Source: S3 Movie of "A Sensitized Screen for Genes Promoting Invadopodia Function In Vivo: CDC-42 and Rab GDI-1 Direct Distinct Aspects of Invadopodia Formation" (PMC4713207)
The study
The authors study the anchor cell of living C. elegans larvae, a specialised uterine cell that crosses the basement membrane to contact the vulval cells beneath it. They use RNAi, mutants and live imaging to ask what controls invadopodia, small F-actin-rich membrane protrusions at the cell's basement membrane-facing surface.

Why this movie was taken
It shows an anchor cell in a vulvaless animal. The larva was treated with lin-3 RNAi, so the primary vulval precursor cells are not specified and their diffusible cue is absent. A separate movie shows the wild type. The view is ventral, onto the invasive surface, before the basement membrane is breached. Both panels show the same cell: left, F-actin alone (mCherry::moeABD, expressed in the anchor cell, grey); right, the same signal with magenta spots marking invadopodia, assigned by software using a threshold on F-actin. Spinning disk confocal, anaesthetised worm, one frame per minute for 24 min, played at 10 frames per second. Scale bar 5 µm.

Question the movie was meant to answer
Without the vulval cells, how many F-actin-rich invadopodia are present at the invasive surface, and how do they appear, persist and disappear over time?

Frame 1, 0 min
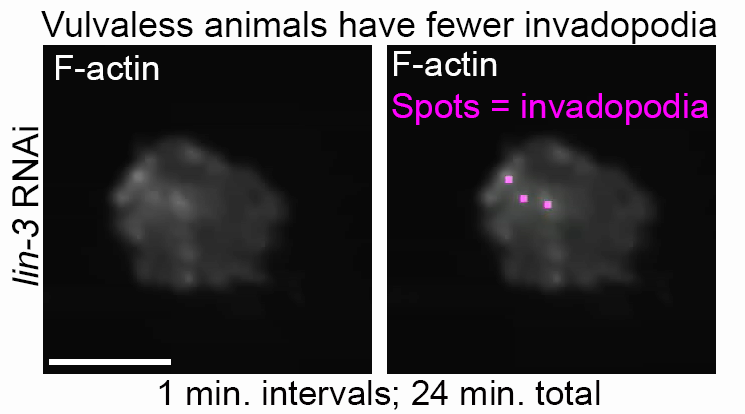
The anchor cell is building only a few invadopodia while still pressed against an intact basement membrane. We look straight onto its invasive surface, about 7 µm across, with moeABD binding the cell's F-actin. From other work, integrin and netrin signalling polarise this surface toward the basement membrane, and Arp2/3 branched actin assembly drives its protrusions (PMC7815685), which cofilin helps take apart. Invadopodia therefore form and collapse repeatedly, until one or occasionally two breach the membrane.

Normally the anchor cell secretes LIN-3, an EGF-like signal that specifies the primary vulval cells, and these send back a diffusible cue that activates CDC-42 and promotes invadopodia formation (PMC4771172). Here lin-3 RNAi breaks that loop at its first step, so the movie tests how much protrusive activity the anchor cell sustains without the cue.

At this moment, three actin foci are scored as invadopodia, all in one half of the surface, from near its edge to its interior. Elsewhere F-actin is low and diffuse, with unscored patches along the rim that may be cortical actin or protrusions below threshold. The cell thus retains some capacity to assemble invadopodia without vulval induction, probably through integrin at the basement membrane and netrin, which comes from the ventral nerve cord rather than the vulval cells (PMC7815685). One frame cannot tell whether the low number reflects rare initiation or short lifetime.

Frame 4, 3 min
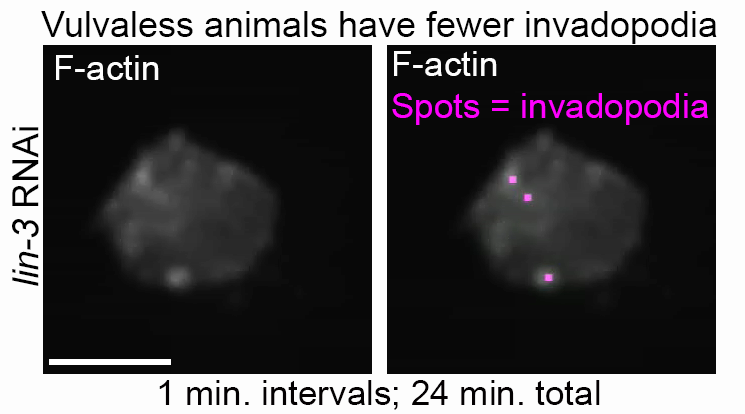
The anchor cell keeps starting and dismantling invadopodia without the vulval cue, holding only three or four at a time. A faint actin patch at the rim, far from the first cluster, intensifies into a compact focus, is scored by 2 min and is stronger at 3 min. At least this one of the earlier unscored rim patches was therefore probably a nascent protrusion, and assembly is not confined to one half of the surface.

Meanwhile the central focus has lost most of its F-actin by 2 min, when it is still scored, and drops below threshold at 3 min, so a score can outlast the dense actin it marks. Two sites along the side edge each score for a single frame, though hazy actin remains there, so threshold crossing may exaggerate their turnover. The original near-edge focus is scored throughout.

Local branched-actin nucleation probably outpaces severing and depolymerisation at the growing site, with the reverse where foci fade. Initiation clearly continues, so the low number is not a complete block in assembly; a reduced rate remains possible.

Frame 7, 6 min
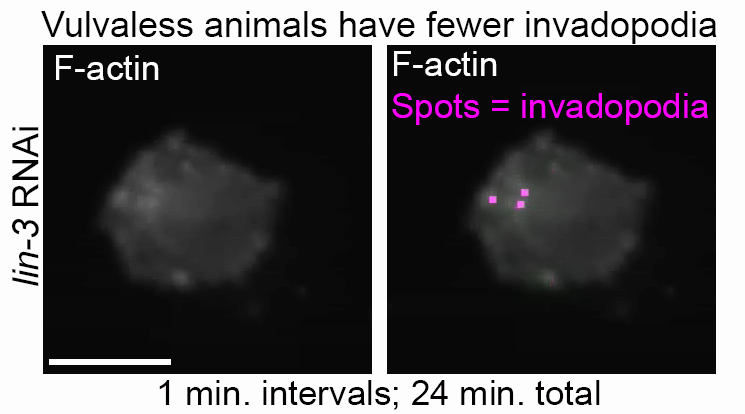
The anchor cell briefly raises its invadopodia count to five, then falls back to three, so the earlier ceiling of three or four was too low. By 4 min a new focus has formed inside the edge and another has joined the original cluster. The 4 and 5 min images look identical, possibly a repeated frame, so they cannot establish that all five foci were stable.

By 6 min the new inner focus has nearly vanished. The far-rim focus, strongest at 3 min, has faded below threshold but leaves a visible actin patch: it is shrinking rather than abruptly lost. The original near-edge focus is no longer distinct, while a focus at the side edge and a close pair inside it are scored. These could be new assemblies or rearranged older ones.

Actin nucleation thus continues without the vulval cue, favouring one sector, perhaps where polarity or nucleation factors are concentrated. Disassembly probably keeps pace, preventing accumulation.

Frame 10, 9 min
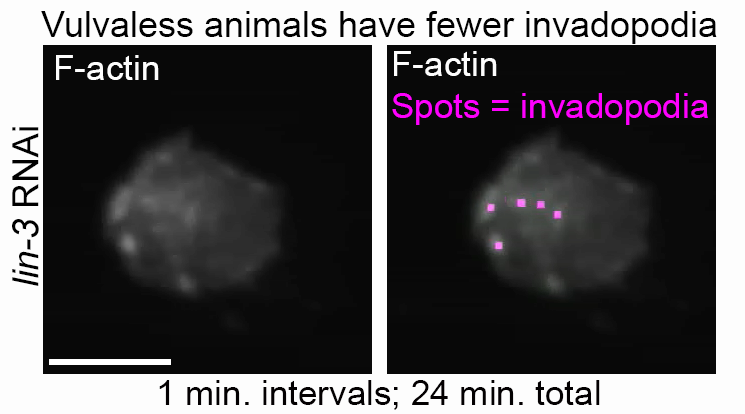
The anchor cell assembles protrusions faster than it loses them over this interval: the scored count climbs from three to four at 7 min and to five at 8 and 9 min. Five is therefore a level it can return to without the vulval cue.

Assembly can be fast. A compact focus at the side edge, not distinct at 8 min, is among the strongest by 9 min, so local actin nucleation can build one within about a minute. The favoured sector also extends inward: a focus near the centre is scored at 8 min, and by 9 min foci form a row from the edge toward it. Its hazy actin suggests a shared network from which foci condense and disperse, though at one-minute sampling individual identities are uncertain.

The far-rim patch was not simply shrinking, as I suggested: it is scored again at 7 min and stays visible afterward, though unscored. That site probably outlasts its scored periods, perhaps through repeated nucleation, so spot lifetimes can underestimate persistence.

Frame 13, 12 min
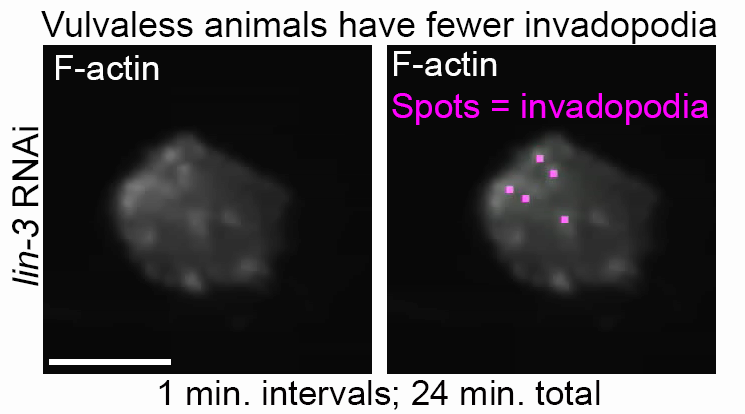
The anchor cell passes through a brief burst of invadopodia and then regroups its F-actin into fewer, more scattered foci. The scored count rises from five to seven at 10 min, the highest so far without the vulval cue, then returns to five at 11 and 12 min. Most of the added foci lie in the favoured sector. The cell's total moeABD signal rises by about 5% at 10 min and then falls by only about 2% by 12 min, so the lost protrusions do not reflect a cell-wide loss of F-actin.

At the favoured sector's edge, F-actin builds into an elongated band that is brightest at 11 min, when the count has already fallen, and is diffuse by 12 min. More F-actin therefore does not mean more invadopodia: the band may be cortical actin or several merged protrusions. Its loss within about a minute suggests rapid severing and depolymerisation, although a focus shift could contribute. The compact side-edge focus weakens from 9 min onward but stays scored until 11 min.

By 12 min, scored foci are spread more widely. The quieter half is not inert: a compact unscored focus shows there at 10 min, near where one showed at 7 min, is gone at 11 min and returns by 12 min beside a broader rim patch. That half can evidently concentrate actin too, so the sector bias is probably one of degree.

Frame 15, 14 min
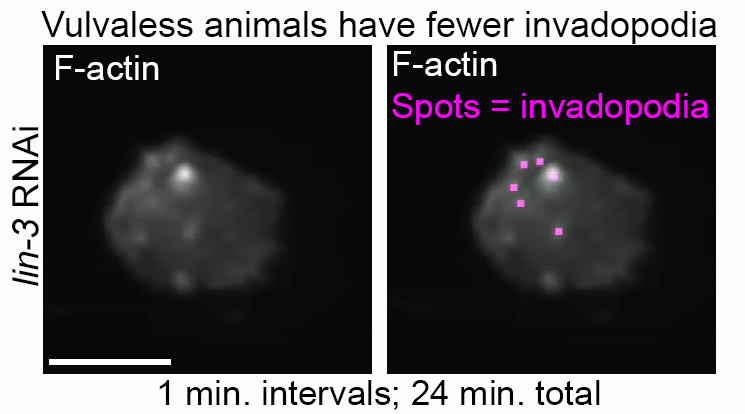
The anchor cell now concentrates F-actin into one exceptionally strong invadopodium, showing that losing the vulval cue does not prevent intense local assembly. The 12 and 13 min images look identical, possibly a repeated frame, so the surge took at most one or two minutes. It arises in the favoured sector, at or beside a weak focus already scored at 12 min, so an existing site probably re-ignited through rapid branched-actin nucleation, although a new protrusion there is possible. A focus shift alone is unlikely, because the other foci do not brighten with it.

Elsewhere actin weakens: the haze at the side edge thins and patches in the quieter half become more diffuse. The growing focus may be competing for a limited pool of actin or nucleators, but this is a guess. The scored count rises only from five to six, so count alone misses how unequal the protrusions are. With no basement membrane marker, nothing here indicates a breach.

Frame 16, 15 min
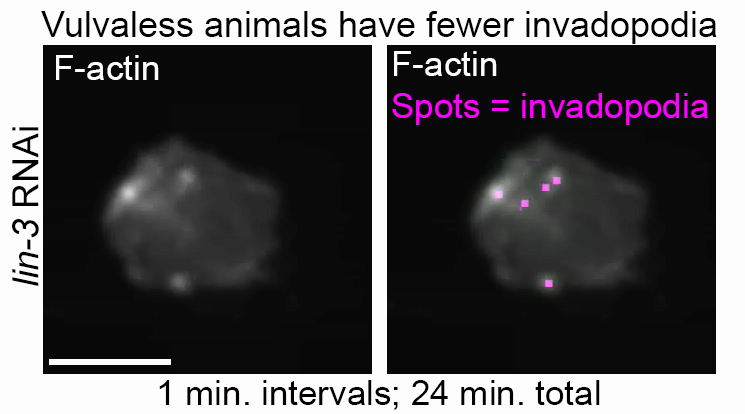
The anchor cell takes apart about half of its strongest invadopodium within a minute, so intense F-actin assembly does not keep a protrusion at its peak for long here. The focus that dominated at 14 min is smaller and dimmer but still scored, and remains the second brightest on the surface, so this is partial disassembly rather than loss. Filament severing, probably by cofilin, would explain such a fast fall once branched nucleation drops.

Meanwhile, actin builds at the side edge into a new strong focus within an elongated band, much like the band at 11 min, so part of it may be cortical. The cell's peak of assembly has thus moved within the favoured sector, while total moeABD signal hardly changes. This fits my guess of competition for a shared actin pool, but independent flickering would look similar.

The patch on the opposite rim, visible but unscored at 14 min, sharpens and is scored again, supporting repeated assembly at a persistent site. The central focus and two near the edge are lost, bringing the count from six to five.

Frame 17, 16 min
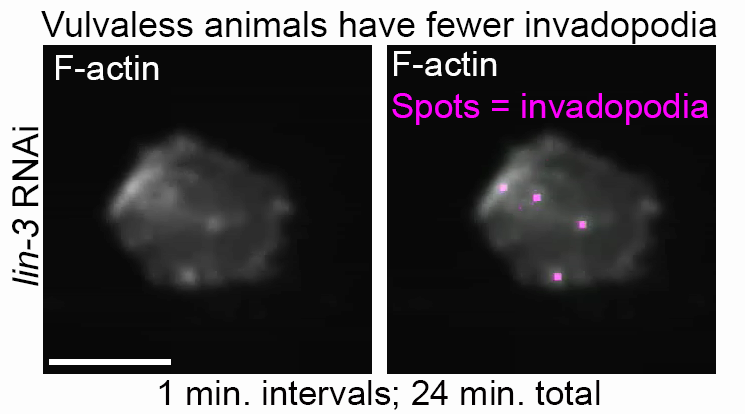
The anchor cell loses more invadopodia than it builds, and the scored count falls from five to four, yet it does so while gaining F-actin: its total moeABD signal rises by about 10%, mostly outside discrete foci. The close pair inside the favoured sector, including what was left of the 14 min focus, is no longer scored, and only diffuse F-actin remains there. One new compact focus condenses near the centre, in a region with only faint haze at 15 min. Dismantling and initiation therefore still run side by side without the vulval cue, each within about a minute.

At the side edge, the strong focus flattens into an elongated band along the cell margin, with one spot still scored in it. Its actin is probably redistributed or reassembled along the cortex rather than simply lost, so a scored spot there is weak evidence for a discrete protrusion.

The opposite-rim focus persists, moving only with the whole cell. Unscored patches strengthen along the rim of the quieter half, where the cell margin also reaches slightly farther out, again suggesting activity beyond the favoured sector. A slight focus shift could contribute, although the outline is no sharper or softer than at 15 min.

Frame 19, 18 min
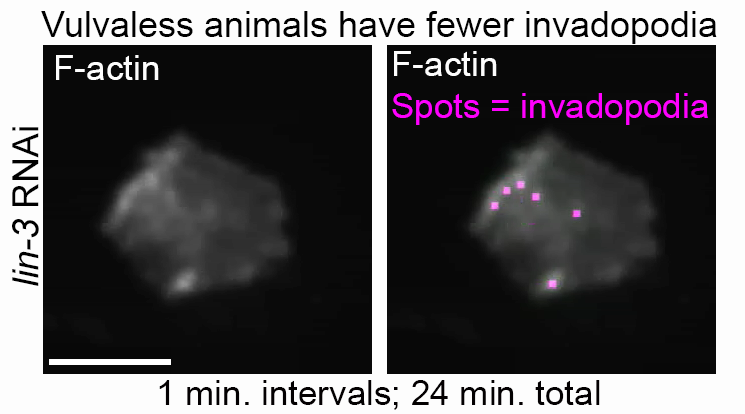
The anchor cell swings back toward assembly without the vulval cue, raising its scored count from four to five at 17 min and six at 18 min. Much of this rise comes from the side-edge actin band, which extends along the margin and becomes clumpier, with three spots scored in or beside it by 18 min. Actin there is probably being rearranged as well as newly assembled, so the higher count may overstate how many discrete invadopodia were added.

The opposite-rim focus is clearer evidence of growth. Scored in every frame since 15 min, it brightens sharply by 18 min and elongates, consistent with renewed branched-actin nucleation at a persistent site.

Inside, an invadopodium scored only at 17 min disperses within a minute. The central focus weakens below threshold at 17 min; the one scored at 18 min lies slightly away, so it may be a neighbour rather than a re-ignition. Long-lived and brief sites thus coexist.

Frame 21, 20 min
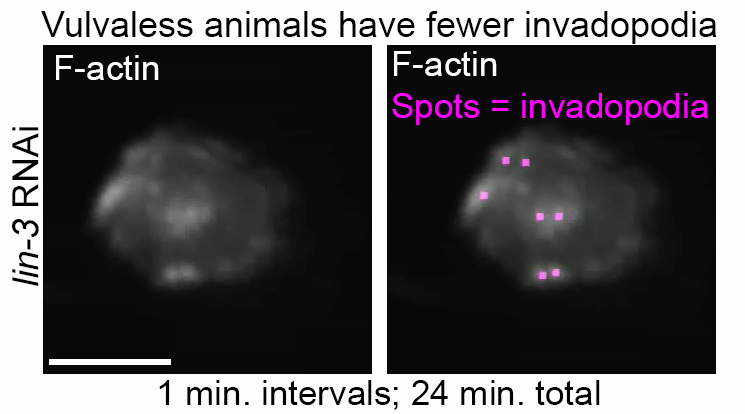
The anchor cell matches its earlier peak of seven scored invadopodia at 20 min, after holding six at 19 min, so that level without the vulval cue was not a one-off. Most of the new F-actin gathers near the centre of the invasive surface: a small patch condenses at 19 min and by 20 min is a broad, bright cluster with two scored spots. Branched-actin nucleation has probably switched on across a small central zone, away from the cell margin, so cortical actin is an unlikely explanation.

The opposite-rim focus, still scored, dims at 19 min and by 20 min resolves into two adjacent foci. It may have split, or a neighbour may have assembled beside it; either way, one persistent site adds two to the count. The side-edge band shortens into a bright patch with a single scored spot.

By 20 min the cell's footprint also widens by about 5%, shifts, and has a softer outline, so flattening, a tilt or a focus shift may contribute to these changes.

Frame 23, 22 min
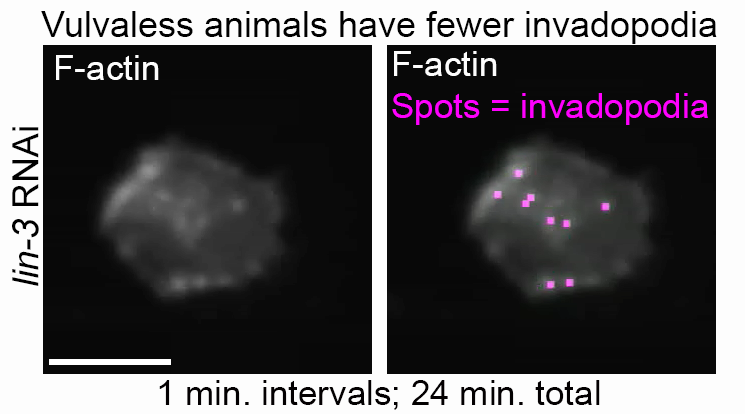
The anchor cell reaches its highest scored count so far, nine invadopodia, while its F-actin becomes divided among many weak foci. Seven is therefore not its ceiling without the vulval cue. The 20 and 21 min images look identical, possibly a repeated frame, so the change took one or two minutes and stability at 21 min cannot be inferred.

The broad central cluster loses most of its brightness but keeps two scored spots, probably because depolymerisation outpaces nucleation without fully clearing the site. A tight new pair is scored between it and the side edge. A small isolated focus is scored well inside the quieter half for the first time; compact but unscored foci had shown in that region at 7, 10 and 12 min, so its capacity to assemble them is not new. The opposite-rim pair dims and spreads into a beaded row, while the side-edge actin re-extends as a band that holds two scored foci and is probably partly cortical.

The cell outline sharpens again, so better focus may have lifted weak foci over threshold and inflated the rise.

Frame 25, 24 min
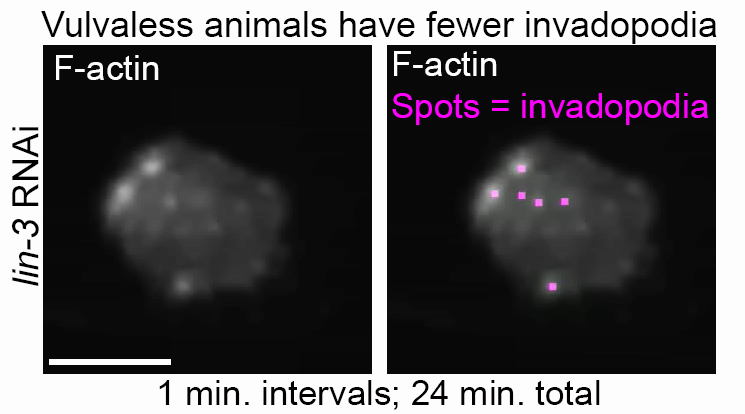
The anchor cell quickly gives up its peak of nine invadopodia, falling to six at 23 min and holding six at 24 min, so that peak was brief. The isolated focus in the quieter half is no longer scored at 23 min, and the beaded row on the opposite rim shrinks to one focus, which is more compact and brighter by 24 min. The central pair, already faint at 23 min, is no longer scored at 24 min, while two new foci are scored closer to the side edge and a third, just beyond them, persists from 23 min. A steady count therefore hides replacement of some protrusions and survival of others.

The two side-edge sites already scored at 22 min stay scored through 24 min. Actin between them brightens as a band at 23 min and then condenses, leaving two strong, separate foci. I leaned too far toward a cortical origin: the band probably also holds actin that belongs to invadopodia lasting at least two minutes.

Over 24 min, the cell without the vulval cue kept initiating protrusions, ranging from three to nine. About half are scored in only one frame, but the opposite rim and one weak inner site in the favoured sector are scored over and over. The cue is thus not needed to start invadopodia; whether it raises initiation or lifetime requires comparison with wild type.

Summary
The anchor cell keeps building and dismantling invadopodia at its basement membrane-facing surface although lin-3 RNAi removes the induced vulval cells and their cue. From other work, the cue activates CDC-42 and promotes invadopodia formation (PMC4771172), while netrin comes from the ventral nerve cord (PMC7815685) and should remain here. Branched-actin nucleation probably drives protrusion, and cofilin severing helps dismantle it. Here, moeABD shows F-actin condensing into foci and dispersing, often within a minute or two.

The cell starts with three scored invadopodia (0 min), reaches five (8–9 min) and peaks briefly at seven (10 min). One intense focus dominates at 14 min and is roughly halved by 15 min, when actin has built up at the side edge. The count drops to four (16 min), climbs to seven (20 min) and nine (22 min), then settles at six (23–24 min). Total moeABD signal rises by about 30% and the footprint by about 12%, so later counts may be higher partly because the surface spreads or comes into better view. Most foci form in one sector, where actin alternates between an elongated band (18 min) and discrete foci (24 min). The opposite rim holds a recurrent focus. No breach can be judged without a basement membrane marker.

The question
Without vulval cells, this anchor cell carries three to nine scored invadopodia at a time, five on average. The wild-type cell in the companion movie carries three to seventeen, nearly nine on average, so "fewer" holds for this pair, but one cell of each cannot show how general it is. Foci appear by local F-actin condensation, often within a minute. Linking scores that recur within about 0.5 µm, roughly half last a single frame in both cells, while new ones appear at about 2.2 per frame here and 3.4 in wild type. Fewer starts therefore look more important than shorter persistence. Two sites stand out: the opposite rim keeps a scored focus from 15 to 24 min, and a weak inner site in the favoured sector is scored in every frame from 3 to 19 min.

Exact lifetimes remain uncertain: sampling is one per minute, the images at 5, 13 and 21 min repeat the ones before them, and thresholding and focus affect scoring. Links in the crowded wild-type cell are more often accidental, which may flatter its persistence.

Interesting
1. The opposite-rim site keeps visible actin when unscored (9 min) and is scored at 15, 18 and 24 min; the inner site recurs too, though its actin is often only haze. They could be stable adhesion or nucleation platforms that fire repeatedly. I am fairly sure that the rim site recurs and moderately sure of the inner one, but unsure why. Faster imaging with integrin or Arp2/3 markers, plus photobleaching, would test this.

2. Invadopodia favour one sector (0, 9, 15 and 24 min): one quadrant with about 27% of the footprint holds 68% of all scores, whereas no quadrant of the wild-type cell holds more than about a third. Without the cue, polarity factors may concentrate in one place. I am sure of the bias in this cell, less of its cause; a tilted surface could mimic it. Z-stacks with a basement membrane marker and netrin-receptor (UNC-40) imaging in many cells, with wild type, would distinguish these.

3. Actin intensity and count diverge: one focus dominates six at 14 min, whereas nine are mostly weak at 22 min, and the count falls at 16 min while total F-actin rises by about 10%. When the 14 min focus surged, total signal barely changed, as expected if protrusions compete for limited actin or nucleators, but a single focus is a small share of the total, so my confidence is low. Locally activating nucleation and checking whether other foci weaken would test it.

